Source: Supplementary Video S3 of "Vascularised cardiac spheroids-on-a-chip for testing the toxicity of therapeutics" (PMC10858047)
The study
The authors make spheroids from human iPSC-derived cardiomyocytes, primary human cardiac endothelial cells and cardiac fibroblasts (4:2:1, 3800 cells each). They keep them in suspension, in fibrin gel, or in microfluidic chips with blood-vessel-forming cells, and compare structure, contractile activity and drug response.

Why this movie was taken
It belongs to the set recording spheroid activity in the different culture settings. The supplement lists it as a spheroid in fibrin gel; by the methods, this means an ultra-low-attachment plate, without added vessel cells or drug. Single-panel bright-field view, 10X objective, no fluorescent marker. The methods give 60 frames per second for recording, but the file's real timing is not confirmed and some frames are repeats. No clock, label or scale bar is visible. Day of culture is not stated. The identification rests on file number; the frames have no label to confirm the setting, and the paper does not identify the dark band or straight edge in view.

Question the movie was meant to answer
Is there any contractile movement in the spheroid, and if so, where and with what rhythm?

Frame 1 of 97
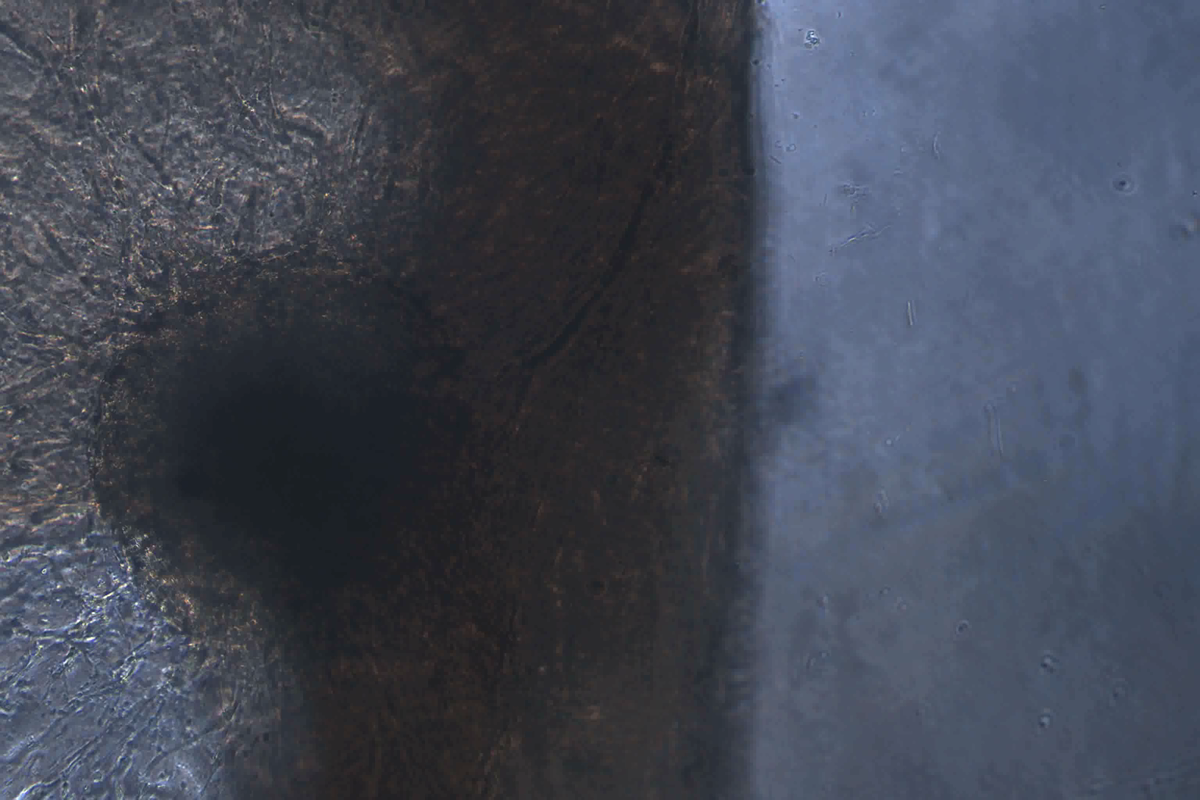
The system is a small engineered heart tissue: human iPSC-derived cardiomyocytes packed with cardiac endothelial cells and fibroblasts, listed as embedded in fibrin gel. In cardiac tissue generally, an action potential opens calcium channels, calcium releases more calcium from internal stores, and myosin pulls on actin until the calcium is pumped away. Gap junctions spread the excitation, so coupled cells shorten together, and iPSC-derived cardiomyocytes often pace themselves. Any shortening should tug on the spheroid rim and the matrix attached to it, which is what this recording can test.

The spheroid is a compact mass, its core so thick that it blocks the transmitted light; motion will be readable only at its granular rim and beyond. Around it, many elongated, interlaced cells or processes fill the gel, so the spheroid has probably sent out migrating cells, most likely fibroblasts with some endothelial cells, though nothing here labels them. The spheroid merges on one side with a dark, faintly fibrous band ending at a straight edge; this could be dense tissue and gel, or partly a shadow from the vessel. Beyond that edge lie only sparse, isolated slender or rounded objects, possibly stray cells. One still frame cannot show whether the tissue is contracted, relaxed or quiescent.

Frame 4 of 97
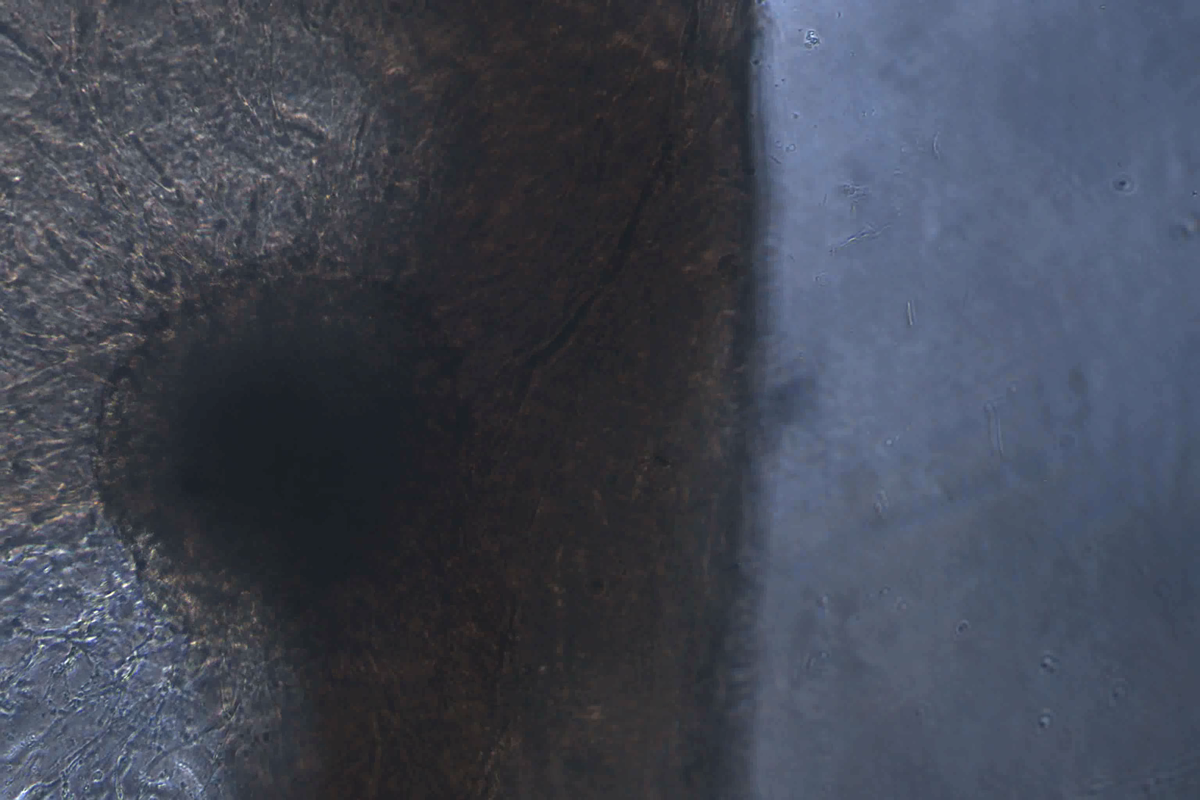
The spheroid beats once and is already relaxing. Its granular rim jumps toward the core by frame 2, by about 3–4% of the spheroid's visible radius, and by frame 4 more than half of that displacement has gone on the lower and outer rim. The neighbouring mesh of elongated cells is drawn in with it, less far with distance from the rim. The scattered objects beyond the straight edge hold their positions, so the field has not drifted. Movement directed at the core and fading outward fits cardiomyocytes shortening nearly together, with cells and fibrin passively transmitting the strain.

The dark band responds too, but weakly: its long crease shifts slightly toward the outgrowth side, by less than a fifth of the rim's movement, probably because the band is bulky, anchored or only loosely attached. The inward jump takes one frame while relaxation is still unfinished two frames later, although frame 3 repeats frame 2 and shows no real hold. One beat is not a rhythm; its return to rest and its repetition are still needed.

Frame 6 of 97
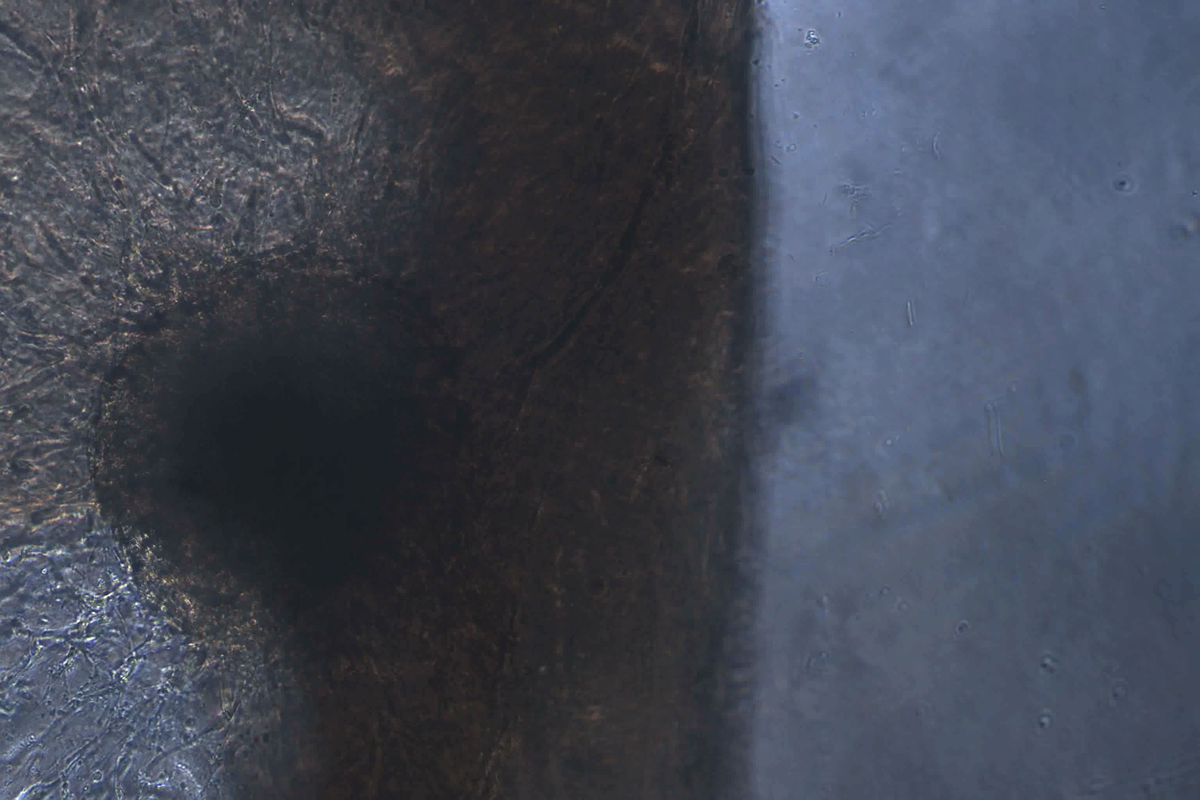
The spheroid finishes relaxing. Its granular rim moves the rest of the way out, almost all of it between frames 4 and 5, and by frame 6 it is back where it lay before the beat. The neighbouring mesh of elongated cells returns with it, while the isolated objects beyond the straight edge stay in place, which argues against stage drift. In cardiomyocytes generally, calcium is pumped back into the stores and out of the cell, myosin lets go of actin, and the stretched matrix and cytoskeleton help the tissue recoil. Elastic recoil could likewise carry the non-beating outgrowth back here.

The dark band recovers in step. Its crease slides back away from the outgrowth side, and its straight edge, which had shifted slightly outward during the contraction, also returns. Strain therefore reaches across the band, though it is much smaller there than at the rim. The complete inward-then-outward sequence makes this a beat, but one cycle gives no rhythm.

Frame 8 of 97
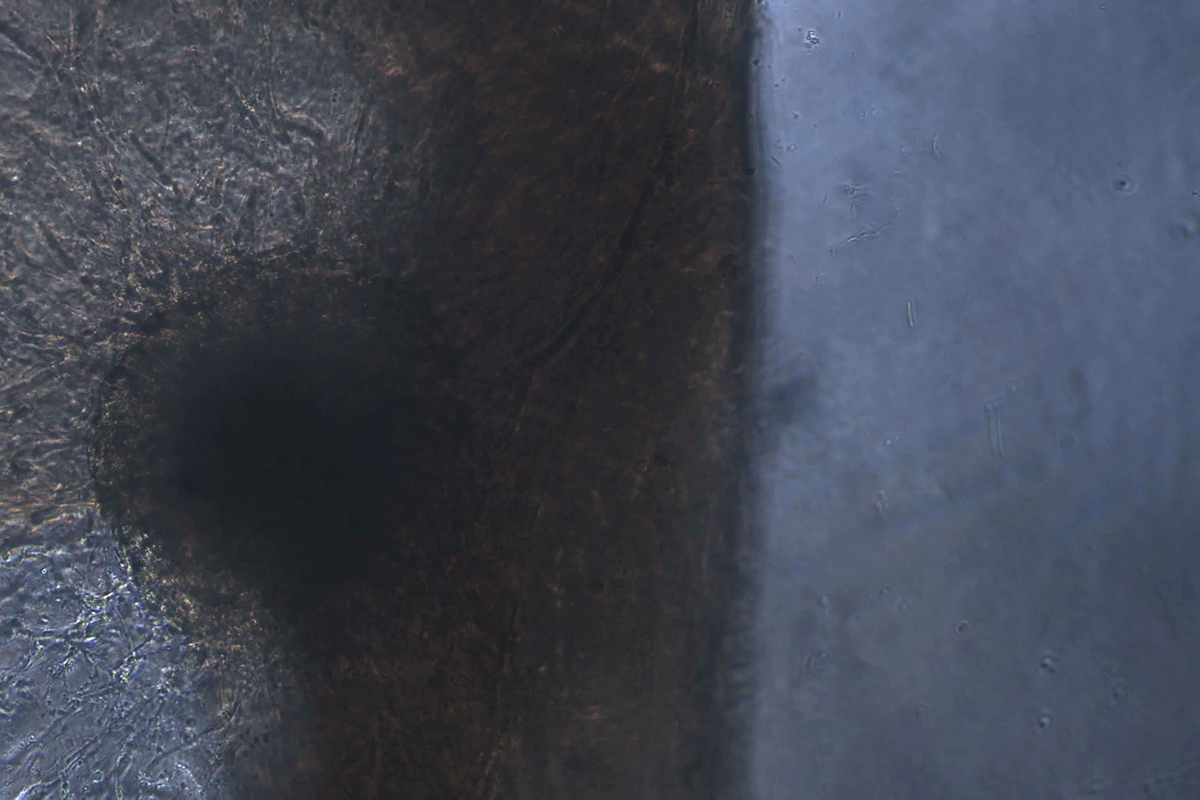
The spheroid appears to be at or near rest: its granular rim, the attached mesh of elongated cells and the crease in the dark band all keep their positions, within the small flicker of fine texture. The outward recoil seen in the previous interval has therefore not visibly continued, which suggests that relaxation is largely complete.

In a paced or self-pacing cardiac tissue, this pause would be diastole, with calcium low in the cardiomyocytes, few myosin heads bound to actin, and the cells waiting for the next action potential. A quiet interval after an inward and outward shift fits one weak beat better than steady drift or slow creep of the gel. However, the interval is short and the file contains repeated frames, so the stillness could be partly duplication, and it cannot yet be used to measure the resting time between beats.

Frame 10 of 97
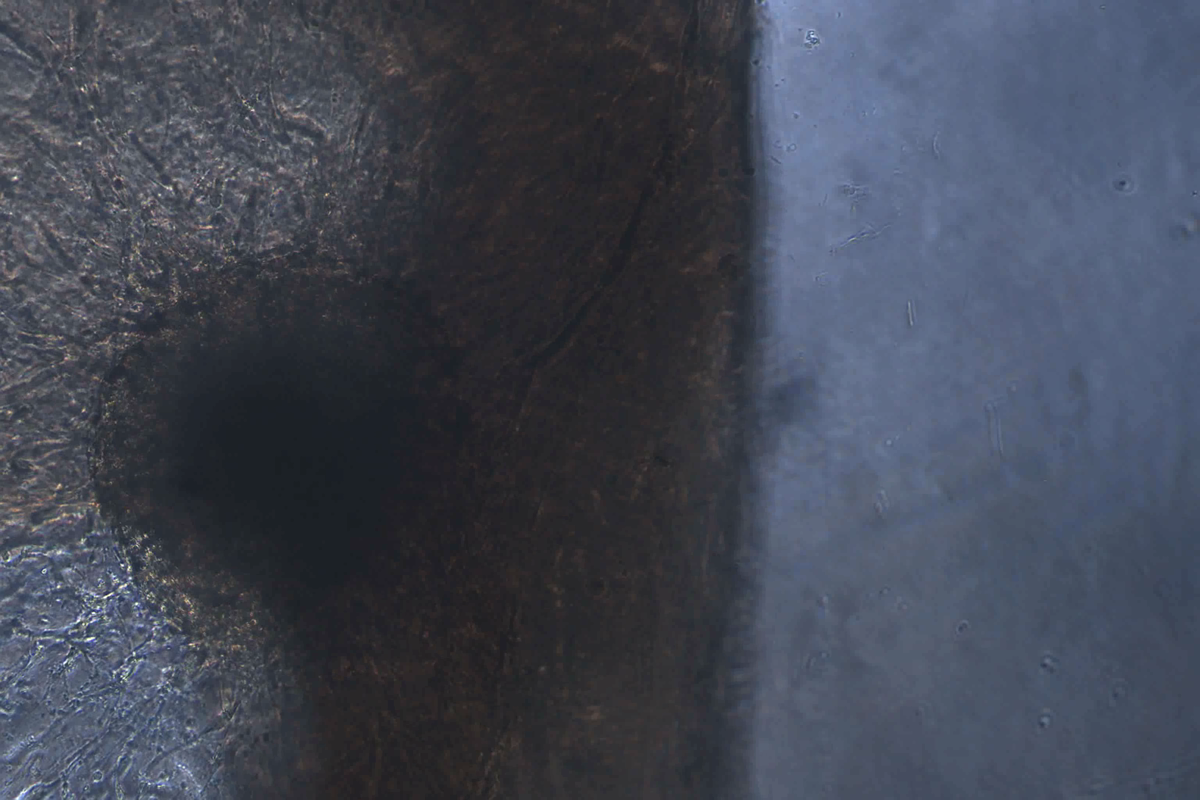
The spheroid still appears to be at rest. Its granular rim, the attached mesh of elongated cells and the crease in the dark band all keep their positions and sharpness, with no new inward pull and no further outward recoil.

The longer pause supports the view that relaxation had finished and that the earlier shift was a discrete twitch, not a steady creep of the gel. The cardiomyocytes are probably still in diastole, although calcium is not measured here and the opaque core could hide weak local shortening. With repeated frames and uncertain timing, this stillness gives no beat interval; a second inward shift of the same rim and mesh is still needed to show rhythm.

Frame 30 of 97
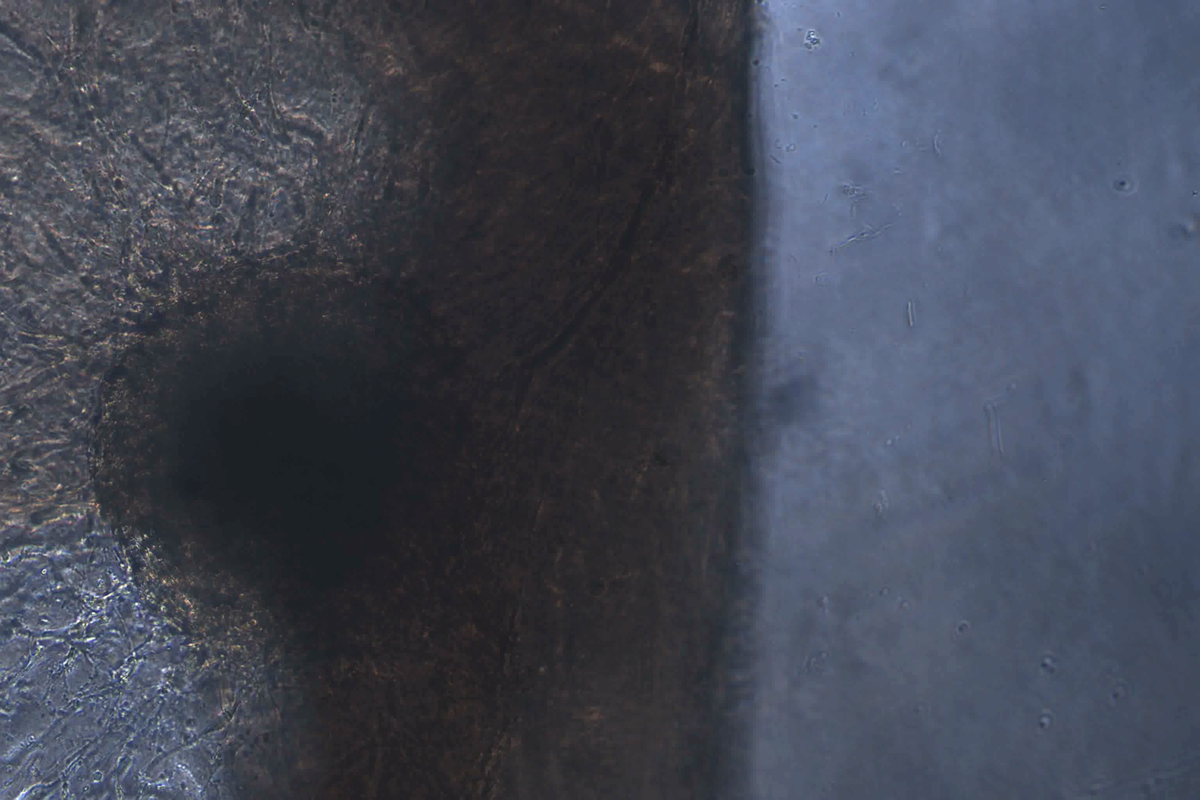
The spheroid beats twice more and rests between beats. Its granular rim jumps toward the core at frame 12 and again at frame 21, each time as far as in the first beat, is about half to two-thirds of the way back at the next distinct image, and is at rest by frames 15 and 24. The mesh of elongated cells is pulled in and released with it, and the band's crease and straight edge shift slightly and return, while the objects beyond the edge stay still. The repetition fits a self-pacing group of coupled cardiomyocytes, although the pacemaker and the calcium signal are not seen.

The three beats so far begin 10 and 9 frames apart, so a regular rhythm is likely, but unconfirmed timing prevents a rate. Frame 30 finds the tissue at rest. The rim and mesh lie almost where they were at the last pause, so the cardiomyocytes show no sustained contracture and the tissue and fibrin recoil with little residual strain. The outgrowing cells show no visible advance, which is unsurprising because migration and gel compaction by fibroblasts generally take hours.

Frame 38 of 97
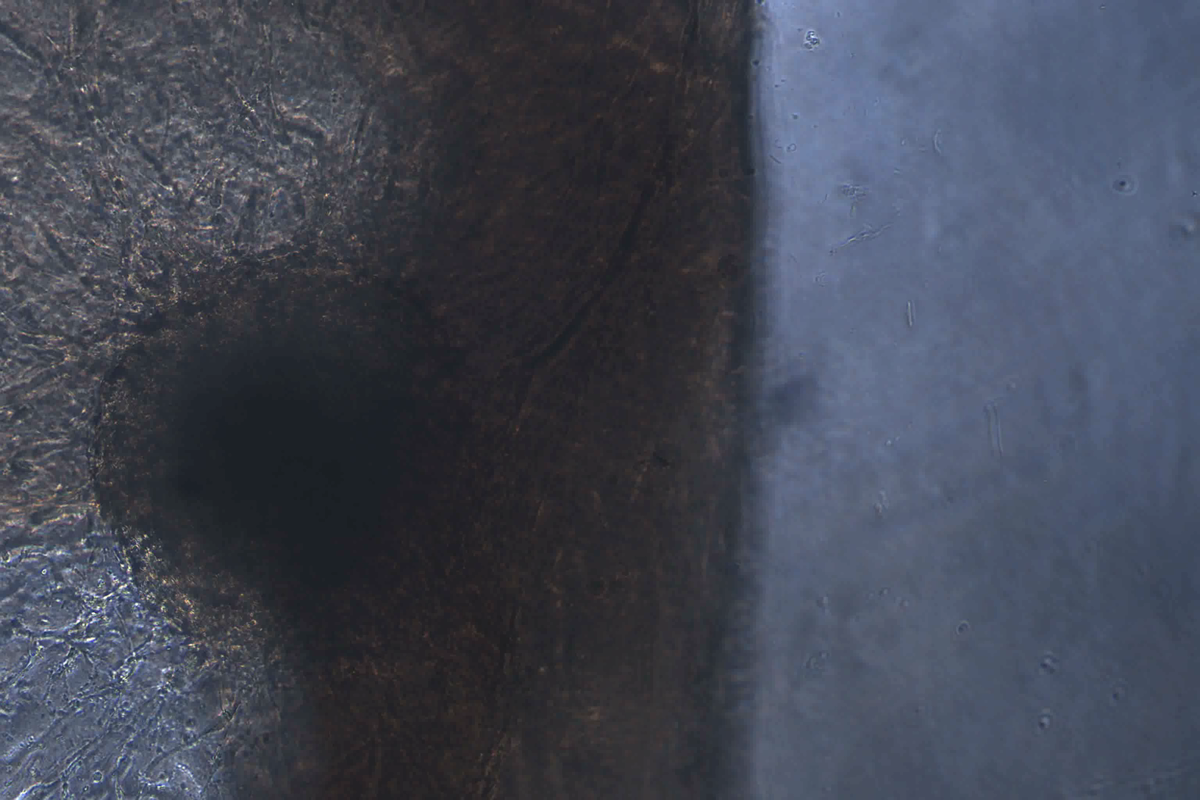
The spheroid beats a fourth time at the start of this interval and then recoils. Its granular rim jumps toward the core at frame 31, is about halfway back at frame 32, and rests again from frame 34. The neighbouring mesh of elongated cells follows with a smaller displacement, while the objects beyond the straight edge hold still. The movement is as large as in the earlier beats and far exceeds the texture flicker. That brief, local, reversible pattern fits a shared calcium-driven contraction of coupled cardiomyocytes, with outgrowing cells and fibrin carried along passively.

The beat begins 10 frames after the previous one, so the intervals are now 10, 9 and 10 frames and the rhythm is regular in frame number. The overall state is unchanged: the rim and outgrowth show no lasting displacement, so each shortening is followed by near-complete elastic recovery. Frame 38 falls in the resting phase.

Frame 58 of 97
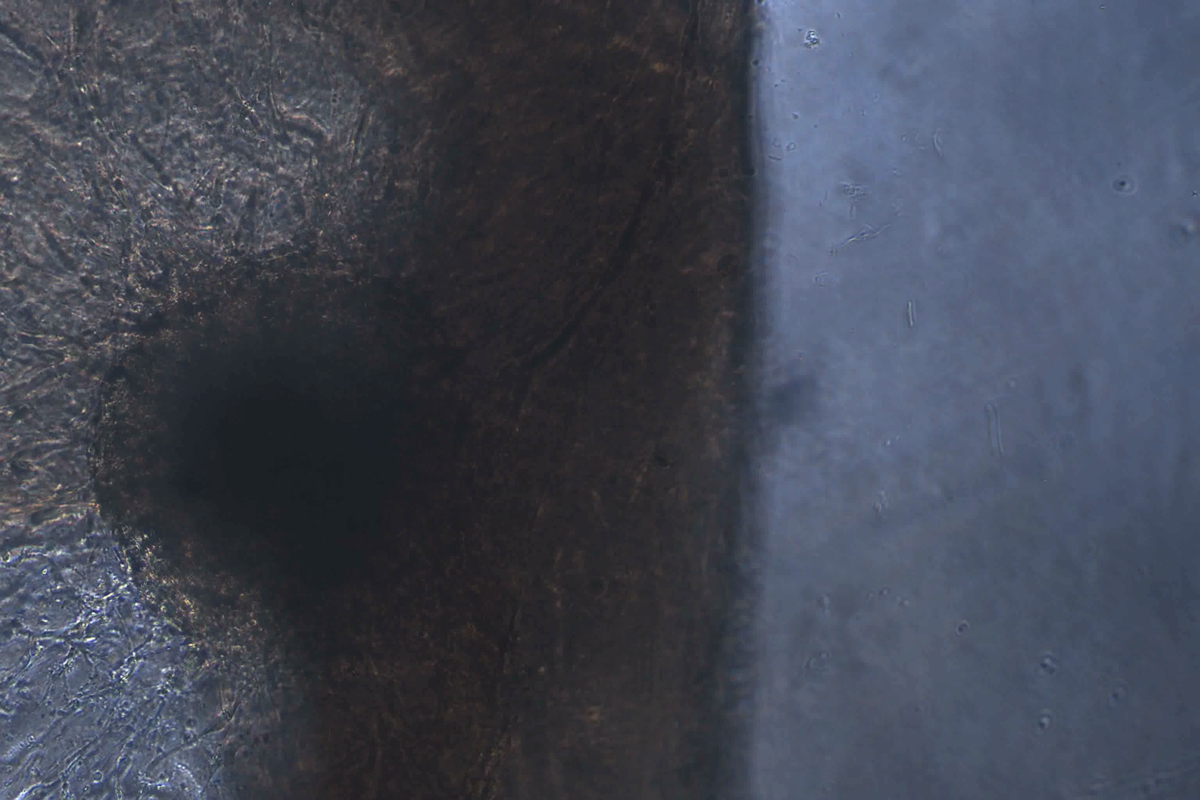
The spheroid keeps beating regularly. Its granular rim jumps toward the core at frames 40 and 50, is back near rest by frames 43 and 53, and pulls the mesh of elongated cells with it each time. These are the fifth and sixth beats, 9 and 10 frames after the ones before, with rim movement about as large as at the start, so contraction shows no clear fading. Between beats the rim and mesh return to nearly the same places, so the cardiomyocytes have developed no sustained contracture and the matrix holds no visible residual strain.

The dark band takes part weakly. Its crease shifts slightly toward the outgrowth side and its straight edge slightly outward during each beat, and both return. A stiff or anchored band would damp small forces in this way. Small changes in the crease's sharpness without movement are better explained by compression. The opaque core still hides where each contraction starts, and the outgrowth shows no advance.

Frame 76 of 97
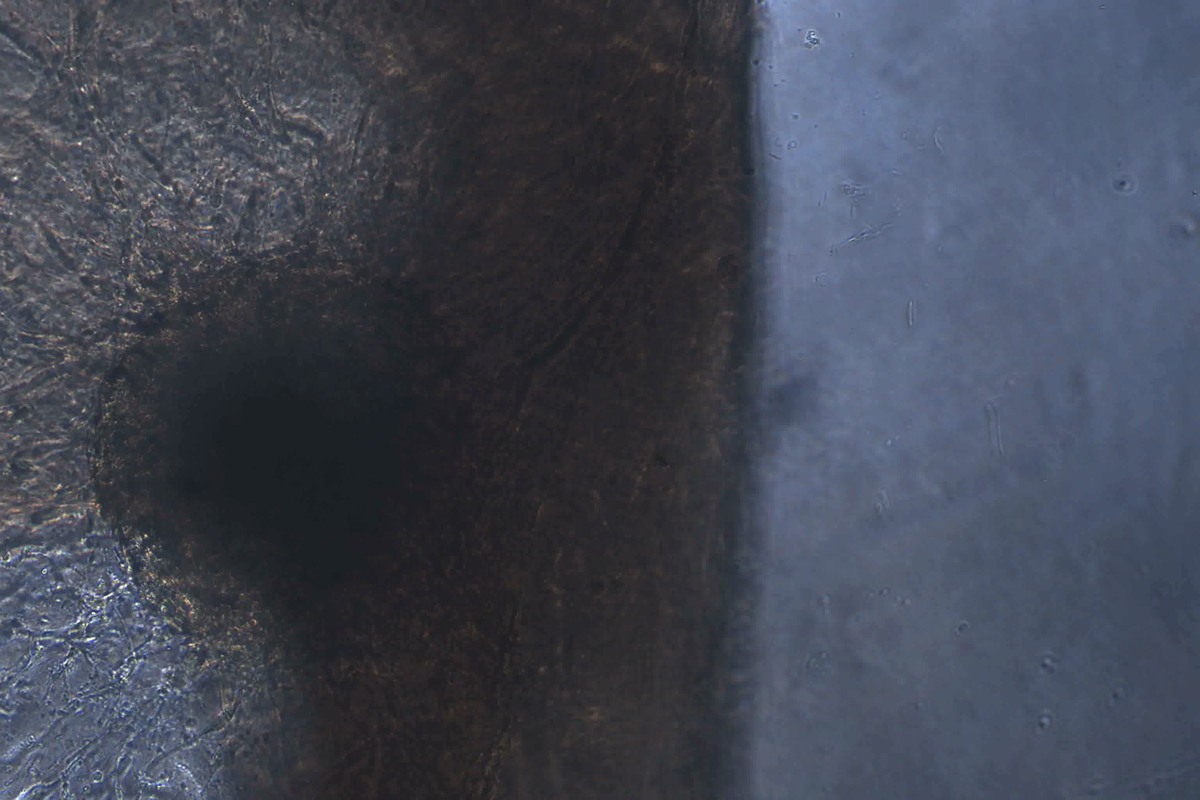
The spheroid beats twice in this interval. One beat starts in the lower outgrowth at about frame 60, fully displaces the granular rim at frame 61 and is nearly over at 62. The next jumps inward at frame 70, is partly released at 72 and is almost back by 73. Frame 71 only repeats frame 70, so the apparent hold at the peak is not evidence of sustained tension. The objects beyond the straight edge hold still, so drift cannot explain the movement.

The sharp onset fits cardiomyocytes excited nearly together, probably through gap junctions, with recoil as calcium is removed and the stretched fibrin and outgrowth pull back. The rim moves most and the mesh farther out less, as expected if the matrix passes on and absorbs the force. The lower rim and mesh lead the upper side by a fraction of a frame, here and in other beats; a spreading contraction or the camera's row-by-row readout could both cause this.

These are the seventh and eighth beats, about 10 frames apart, so the regular rhythm continues. The resting state shows no contracture or visible outgrowth advance. The rate remains unknown because the timing is unconfirmed.

